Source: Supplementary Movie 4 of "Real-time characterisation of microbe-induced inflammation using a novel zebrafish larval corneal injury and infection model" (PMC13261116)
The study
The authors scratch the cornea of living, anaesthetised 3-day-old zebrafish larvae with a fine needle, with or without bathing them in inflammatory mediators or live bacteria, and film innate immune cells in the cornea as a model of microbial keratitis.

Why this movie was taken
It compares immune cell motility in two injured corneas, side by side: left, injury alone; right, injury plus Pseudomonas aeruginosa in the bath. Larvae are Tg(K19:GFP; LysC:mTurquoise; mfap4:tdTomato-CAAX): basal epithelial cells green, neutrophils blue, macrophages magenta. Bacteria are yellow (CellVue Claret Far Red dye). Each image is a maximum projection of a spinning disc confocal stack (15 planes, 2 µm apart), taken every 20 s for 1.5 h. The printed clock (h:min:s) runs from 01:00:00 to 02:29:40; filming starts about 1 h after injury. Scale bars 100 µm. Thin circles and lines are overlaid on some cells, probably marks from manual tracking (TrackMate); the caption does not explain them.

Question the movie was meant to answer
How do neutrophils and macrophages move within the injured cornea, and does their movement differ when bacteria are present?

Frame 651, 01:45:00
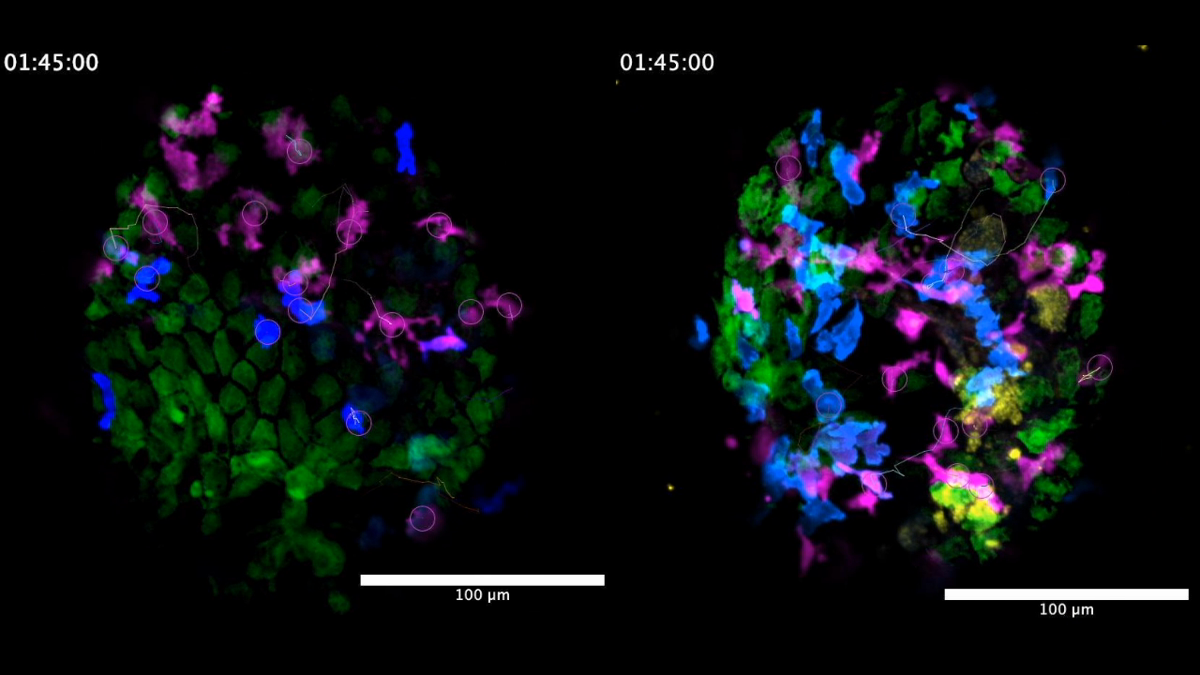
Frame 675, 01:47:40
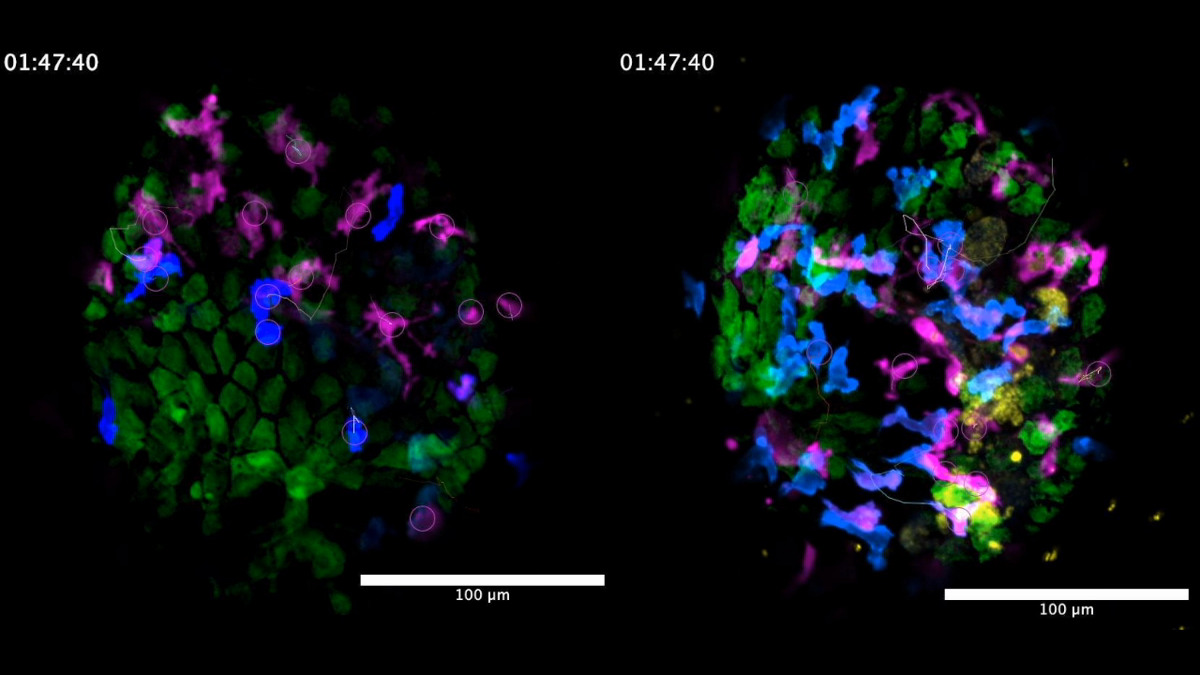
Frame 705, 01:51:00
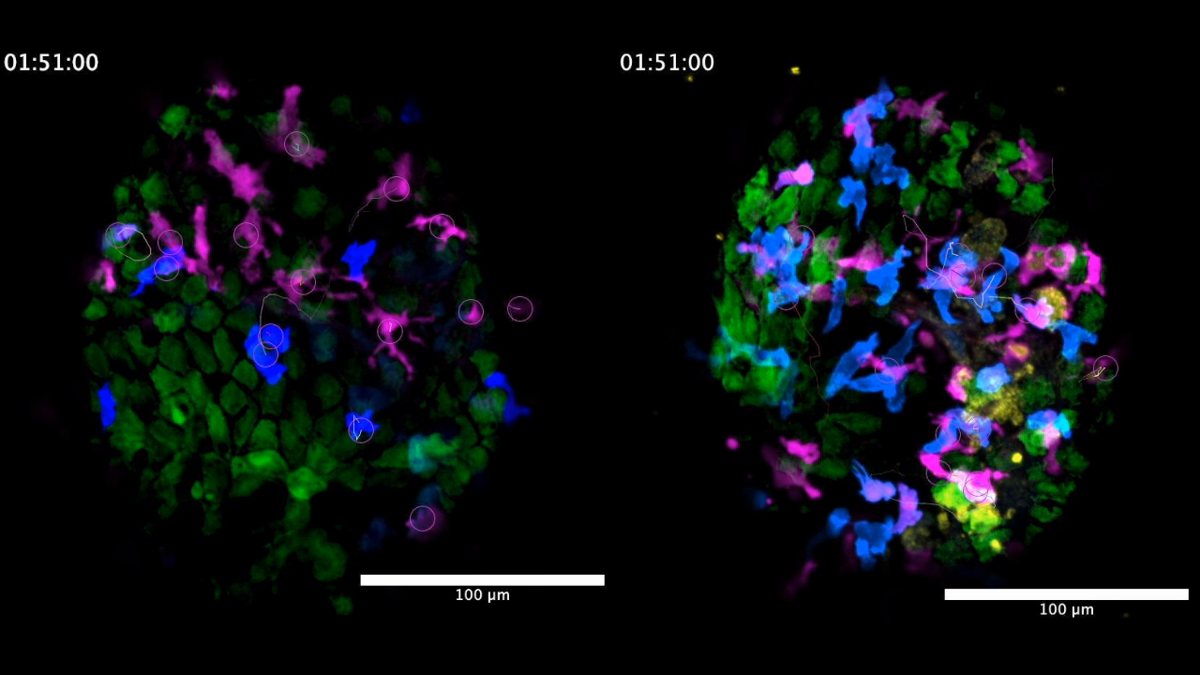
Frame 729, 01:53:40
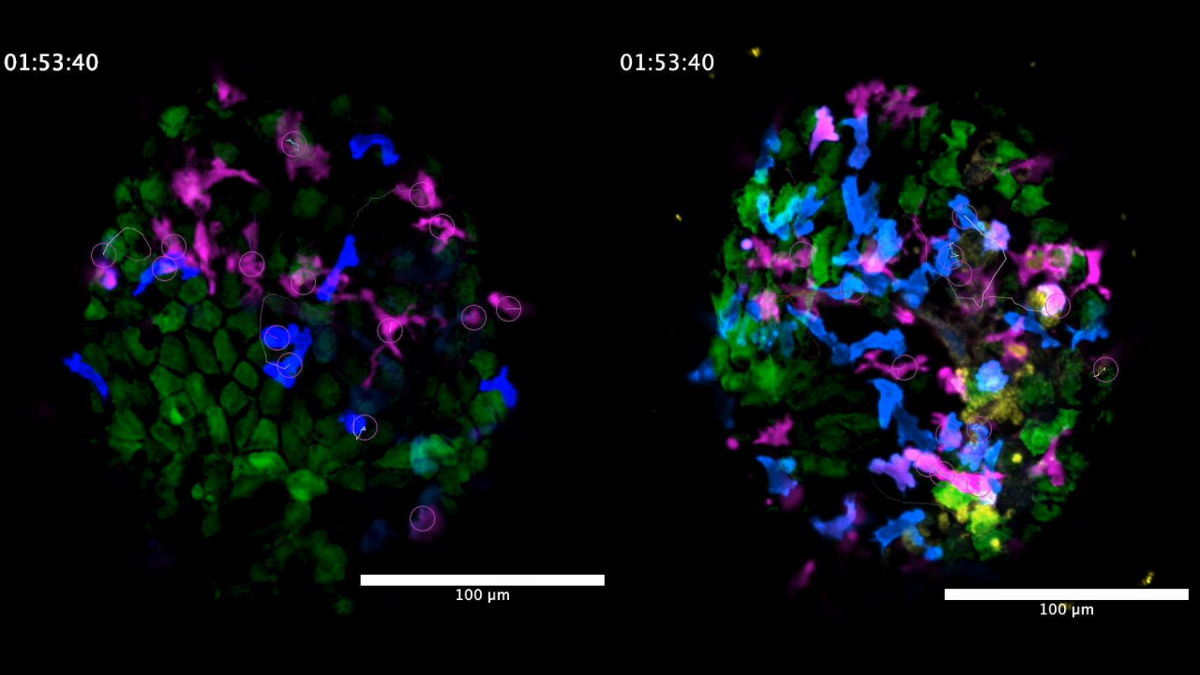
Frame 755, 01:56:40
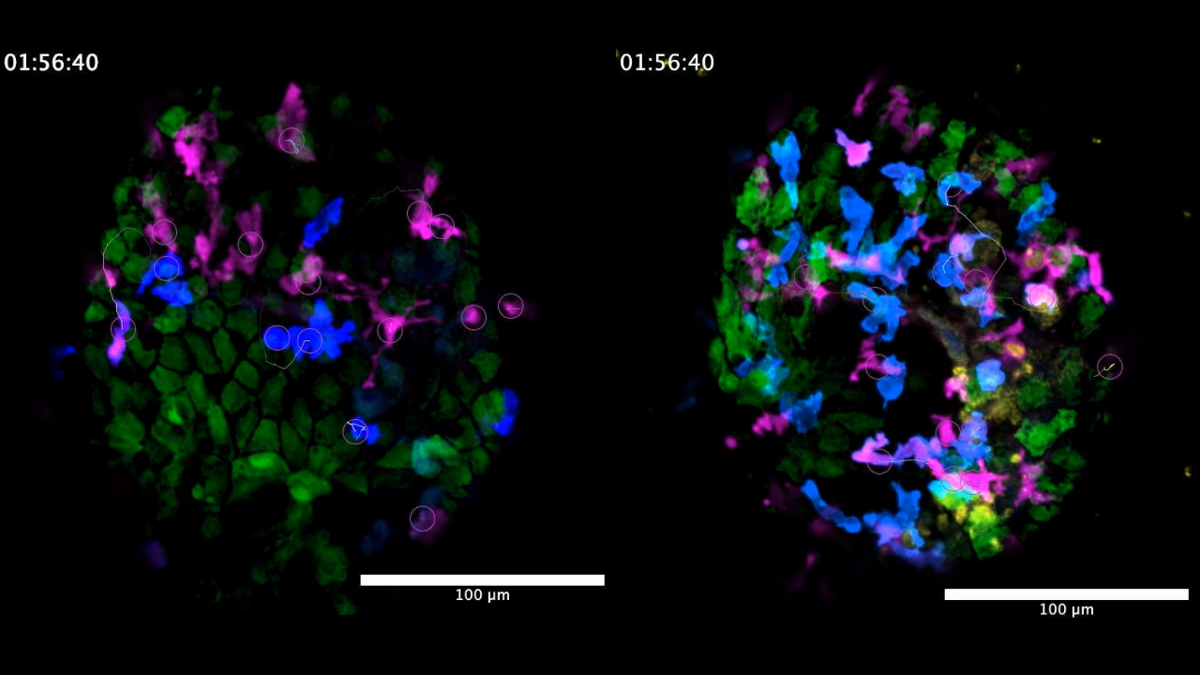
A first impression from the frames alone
Neutrophil rounds up for about 30 minutes, then loses its signal within 40 seconds, with no swarm. Seen: a neutrophil spread over the deposit rounds by 01:51, stays fixed, and loses signal between 02:22:40 and 02:23:20 according to the frame-by-frame notes. Few neutrophils mass there before or after. Established: in zebrafish tail wounds, rounded pioneer neutrophils can seed swarms and release contents (PMC8298094). Inference: abrupt lytic death after contact with bacterial material, perhaps toxin-driven or NET-like, without the usual recruitment. Detachment or loss from the imaged depth remains possible.

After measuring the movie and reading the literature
A rounded neutrophil bursts within 40 seconds
In one bacteria-exposed fish cornea, one white blood cell stopped, stayed rounded for about half an hour, then emptied within 40 seconds while a faint cloud of its fluorescent signal appeared beside it in a single image.

This is one cell in one larva, with no DNA or membrane marker; cause and repetition could not be tested.

A neutrophil in the bacteria-exposed cornea crawls onto a dye deposit at about 01:40, spreads over it, and contracts at about 01:51. From about 02:01 it is a smooth ball 11 um across that hardly moves while other cells pass and touch it. At 02:22:40 it is intact, at 02:23:00 partly emptied, at 02:23:20 gone. The first reader's observation holds.

The first reader asked whether lost signal briefly appears as a haze. It does, in one image. At 02:23:00 a faint blue cloud lies beside the cell, mainly to its right. Median blue 18-26 pixels away goes from 30 to 56 and back to 33, and the rise fades out by about 25 um. Across all time points in both eyes this event ranks first, 14.95 against 9.89 for the runner-up, a moving cell. The tissue does not shift or blur. I conclude, at about 85%, that the membrane ruptured and soluble reporter escaped. Leaving the imaged depth remains possible. Limits: blue is saturated, the cloud is seen once, and the cell body is elongated at that moment.

The cause is unknown: toxin, pyroptosis, NET release, debris or light damage. No burst is seen in the sterile eye or in sterile Movie 2, but one event cannot link bursting to bacteria. Two neutrophils in the sterile eye stay nearly still for long periods without bursting, yet they keep protrusions and are not smooth balls, so they are only a partial control.

No swarm is supported over the time filmed. Neutrophil cover within about 30 um was 0.115 before and 0.115 after the loss, typical of that eye. Against a strong version, cover was higher than before the cell arrived, and filming ends 6.5 minutes later.

I found no report of this event in the passages of text and review file read, Fig. 5 or Supplementary Fig. 3; the authors say their imaging cannot settle neutrophil fate. The nearest work shows zebrafish pioneer neutrophils in tail wounds rounding, stopping and violently releasing contents (PMC8298094). What remains new is a single, time-resolved example in infected cornea without local gathering: a new case of a known kind.

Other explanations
1. Left the 30 um stack or detached (about 6%). For: projection hides depth. Against: no displacement before loss, stable neighbours, diffuse one-sided cloud at that moment.
2. Crawled away quickly (about 3%). For: elongated body at 993. Against: immobile for about 30 min; no matching cell seen leaving.
3. Taken up by a macrophage (about 2%). Macrophage touches its left; no blue body seen inside it.
4. Apoptosis (about 2%). No fragments seen.
5. Imaging or overlay artefact (about 2%). No global change or shift.
Among causes of rupture, phototoxicity and wound damage remain as open as a toxin. No burst in 1 sterile eye does not decide it.

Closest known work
Nearest: PMC8298094 (opened by passages; Isles 2021). Zebrafish tail-wound pioneer neutrophils stop, round up, exclude PI, are not apoptotic, and pioneer and early swarming cells violently release cytoplasm and chromatin; initiation phase 36 +/- 7 min. Same: rounding, arrest, release. Differs: fin wound and swarm. Left as new: one example in P. aeruginosa-exposed cornea, resolved to 20 s, with no local neutrophil increase in the 6.5 min filmed afterwards.
PMC7372224 (opened): dying zebrafish wound neutrophils lose GCaMP signal then take up PI, typically ejected from clusters. Differs: laser wound, clusters.
PMC9345480 (opened): P. aeruginosa-induced neutrophil pyroptosis; swollen round necrotic granulocytes in mouse lung. Differs: host, tissue, marker.
PMC10511713 (opened): PAO1-infected mouse neutrophils, GSDMD-dependent but low LDH release.
Abstract only: PMC11984736, PMC12830592.

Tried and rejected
Drift, defocus, global intensity change: rejected. Haze as chance or motion blur: rejected by the all-time, both-eyes ranking and by inspecting the runner-up. First transient detector and 8-time-point static-loss detector: swamped by crawling cells, not used. The 10-min static-then-lost detector has the focal cell as its largest event (up to 484 px); other hits reach 244 px, and I did not inspect each of them.
Corrected from my first version: I had called a sterile-eye neutrophil (about x 260-274, y 330-342) rounded. It is compact and nearly stationary from about frame 423 to 1053 but keeps small protrusions, and a second stationary one is also not a smooth ball. So sterile cells show that arrest need not lead to bursting; they do not show the smooth rounding. I have no smooth-ball control that survived.

